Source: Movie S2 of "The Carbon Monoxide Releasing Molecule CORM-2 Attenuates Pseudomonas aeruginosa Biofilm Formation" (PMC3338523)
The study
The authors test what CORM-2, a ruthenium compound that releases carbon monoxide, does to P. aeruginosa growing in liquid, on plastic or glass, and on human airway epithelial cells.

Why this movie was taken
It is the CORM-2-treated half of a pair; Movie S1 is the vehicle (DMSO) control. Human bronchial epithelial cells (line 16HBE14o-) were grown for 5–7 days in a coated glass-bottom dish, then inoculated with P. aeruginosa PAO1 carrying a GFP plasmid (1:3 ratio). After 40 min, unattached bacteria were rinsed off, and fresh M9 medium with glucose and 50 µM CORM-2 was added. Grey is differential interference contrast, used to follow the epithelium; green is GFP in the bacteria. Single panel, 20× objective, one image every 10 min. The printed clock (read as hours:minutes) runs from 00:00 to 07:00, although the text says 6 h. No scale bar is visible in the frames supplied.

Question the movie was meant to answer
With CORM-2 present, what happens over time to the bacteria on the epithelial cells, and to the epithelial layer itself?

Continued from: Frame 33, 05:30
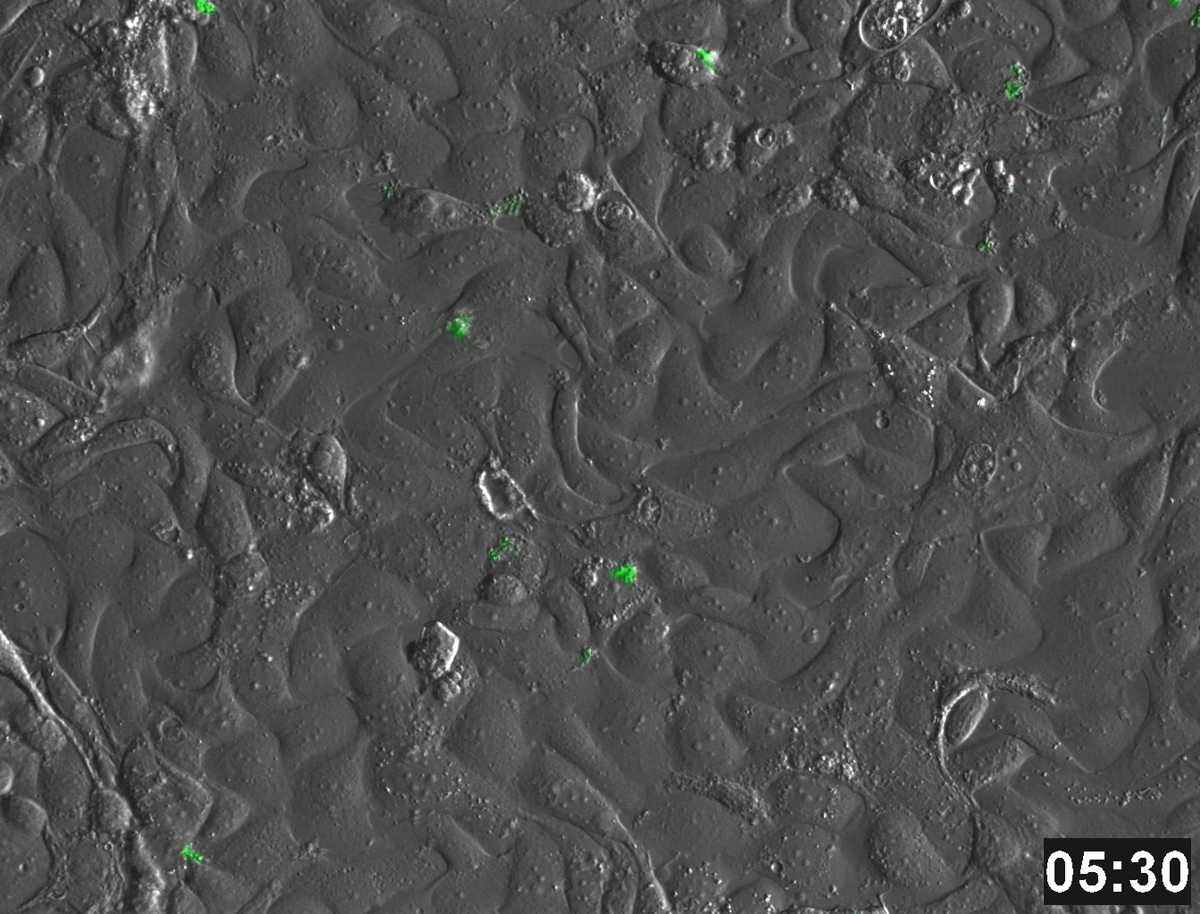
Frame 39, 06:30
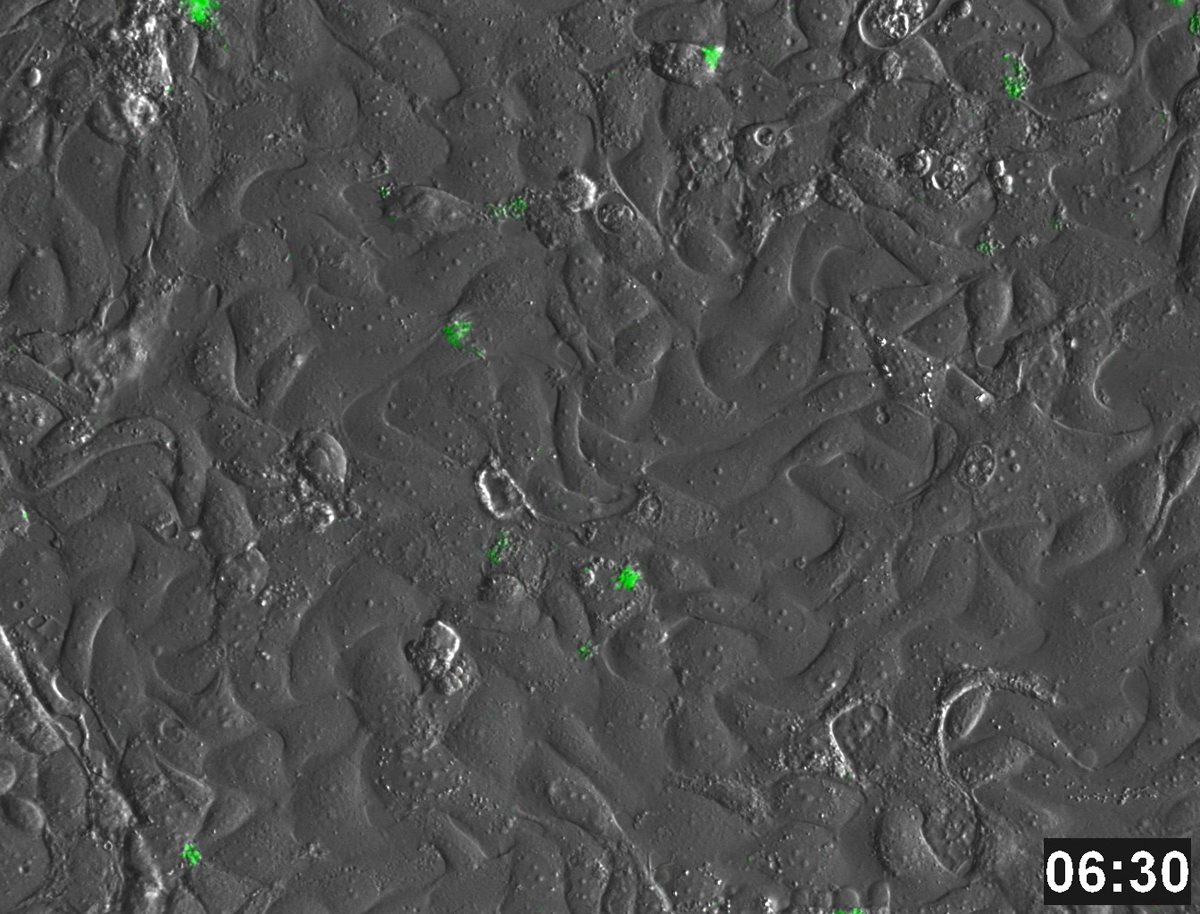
PAO1 is still multiplying where it is attached. The cluster at the top edge grows most, from a small patch to a dense mass by about 06:10, although part of it may be entering the field. The one left of centre keeps its compact core but carries a thin tail of bacteria reaching along the cell surface, which gets thicker and brighter, as if dividing cells were being laid down along a border rather than swimming off. The lower-edge focus, on a cell that contracted earlier, brightens again, and blebs swell beside it by 06:30. A faint focus appears on a refractile dead cell at the left margin. Most of the epithelium remains free of visible GFP, so growth persists in CORM-2 but covers little of the layer.

Epithelial injury spreads in patches. At upper right, the flat cells around the fragmented ones wrinkle from about 05:50 and form a rough, creased area by 06:10, so damage now reaches cells that had stayed smooth beside the dead. At lower right, a cell border lifts into a sharp curved ridge from about 05:50, and a cell near the right edge narrows by 06:20, suggesting cortical contraction or weakening adhesion. The teardrop cell on the left stays smooth, so a dying neighbour does not always take the next cell with it. Little or no GFP accompanies most of these changes, so their cause remains unresolved. No clear gap has opened.

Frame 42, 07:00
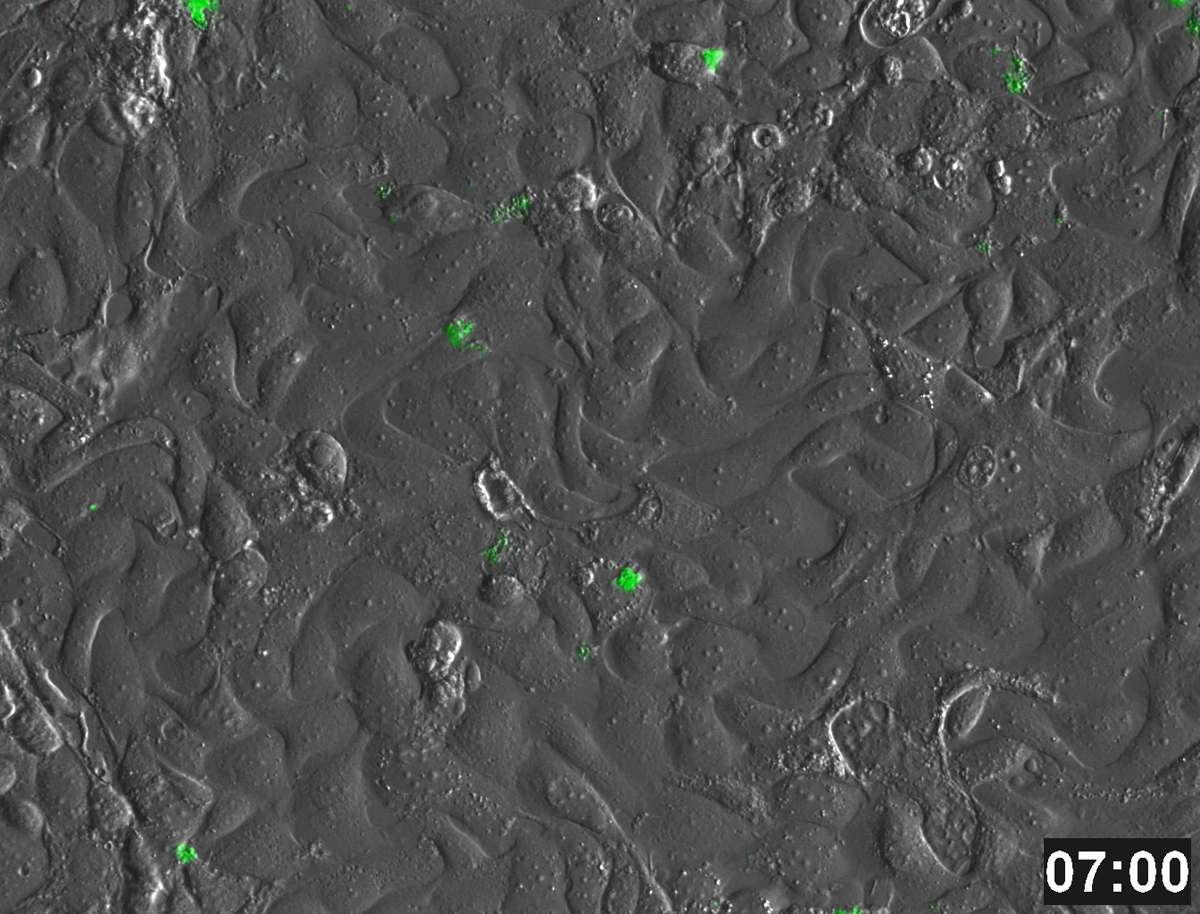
Epithelial cells are still dying singly. At the right edge, the narrowed cell loses its smooth, tapering outline between 06:30 and 06:40 and stays rough and granular, so slow contraction ended in abrupt collapse, probably as its membrane or cortex failed. At upper right, a smooth lens-shaped cell beside the wrinkled patch breaks within the same ten minutes into a string of round blebs, extending the damage there. A flat neighbour of the right-edge cell draws into a small, sharp-edged triangle by 07:00, perhaps the next to go. Below centre, the refractile remnant puts out large smooth blebs at 06:50-07:00, a late stage of breakdown. Little or no GFP marks these cells.

PAO1 continues to grow gently, with GFP up about 10-20% in most clusters in half an hour and about 40% beside the upper-centre cell. The main clusters stay compact, and only the upper-right one gains a few satellites. At the left margin the faint focus dims by 06:40, and a different speck is nearby at 07:00, suggesting bacteria that attach briefly or swim.

After 7 h, visible GFP covers only about 0.6% of the field and the epithelium, though damaged in patches, remains largely continuous. In the vehicle movie, which began with similarly little GFP, signal fills essentially the whole field by now. That contrast supports strong restraint of colonisation by CORM-2, without sterilising the layer.

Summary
Human bronchial epithelial cells form a barrier on which PAO1 must attach, multiply and damage its host, while CORM-2 may restrain the bacteria or stress either partner. At 00:00 the sheet is confluent and no distinct GFP is visible. Sparse bacteria become detectable by about 00:22, and attached foci brighten and thicken, roughly doubling between 02:40 and 03:30 and gaining only about 30-60% an hour in most of the larger clusters by 05:30-06:30. By 07:00 roughly a dozen small microcolonies, plus scattered specks, remain separate, and visible GFP covers about 0.6% of the field.

Epithelial cells die singly throughout. The left and central cells contract by 00:32-01:10, then bleb, empty or fragment over hours. Two cells probably divide, at upper centre (01:30-02:00) and upper right (02:40-02:50), but all four daughters turn granular or rough from about 04:00. Another cell blebs at 04:30-04:40 right of centre, and the upper-right patch widens from 05:50 as flat neighbours wrinkle. Neighbours border the remains and no clear gap opens, although a continuous outline does not prove tight junctions or viability.

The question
With CORM-2 present, PAO1 survives and probably multiplies, but its microcolonies stay discrete: compare 01:40, 03:30, 05:30 and 07:00. The epithelium stays largely continuous but accumulates scattered dying cells, clearest at 01:40, 05:30 and 07:00.

The vehicle movie makes the effect plain. Both movies show a similar GFP area at 01:40 (about 0.05% of the field); the control has about five times more at 03:30 and about thirteen times more at 04:30, then fills the field by 06:30-07:00. Its cells also die, with more refractile remains by 04:00, cells pulling apart and smooth bare areas opening by 04:30-05:00. Scattered death is therefore not peculiar to CORM-2, and the treated layer keeps its continuity longer, probably because fewer bacteria attack it. This is one field per condition, display settings may differ, and dim or out-of-focus bacteria may be missed. An uninfected, drug-treated sheet is still needed to separate CORM-2 toxicity from infection. The movie cannot say whether CO or ruthenium acts; work in *E. coli* attributes killing by CORM-2 mainly to ruthenium (PMC8227206).

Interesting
1. Movement in the treated epithelium declines gradually: typical displacement between frames half an hour apart falls nearly threefold from the first hour to the last, with no sudden freeze, while cells look thicker and smoother-edged. In the vehicle movie motion instead rises to a peak near 04:30-05:00 as cells pull apart. Early settling, poor M9 nutrients, energy loss or drug stress could explain the decline. I am fairly sure of the slowing, not its cause. Cell tracking and ATP imaging with CORM-2, DMSO or inactivated CORM-2, without bacteria, would test it.

2. Several microcolonies sit on or beside damaged cells, and bacteria were already beside the central cell before it contracted, although the left-of-centre cluster grows at a border between flat cells. In other work, *P. aeruginosa* binds dead and extruded cells and gathers at multicellular junctions, including dead-cell binding on this same cell line (PMC5158079). That favours attraction to dying cells, but bacteria could also cause damage. Confidence is low with so few foci. Track attachment against a live death dye, and compare type III secretion mutants.

3. Microcolonies differ: the top-edge and lower-centre clusters stay dense, while the far upper-right one and the one beside the upper-centre cell are looser, and the left-of-centre one grows a tail along the cell surface. Matrix, motility or local surface may differ. I am fairly sure of the pattern. Matrix staining and pilus or flagellum mutants would test it.

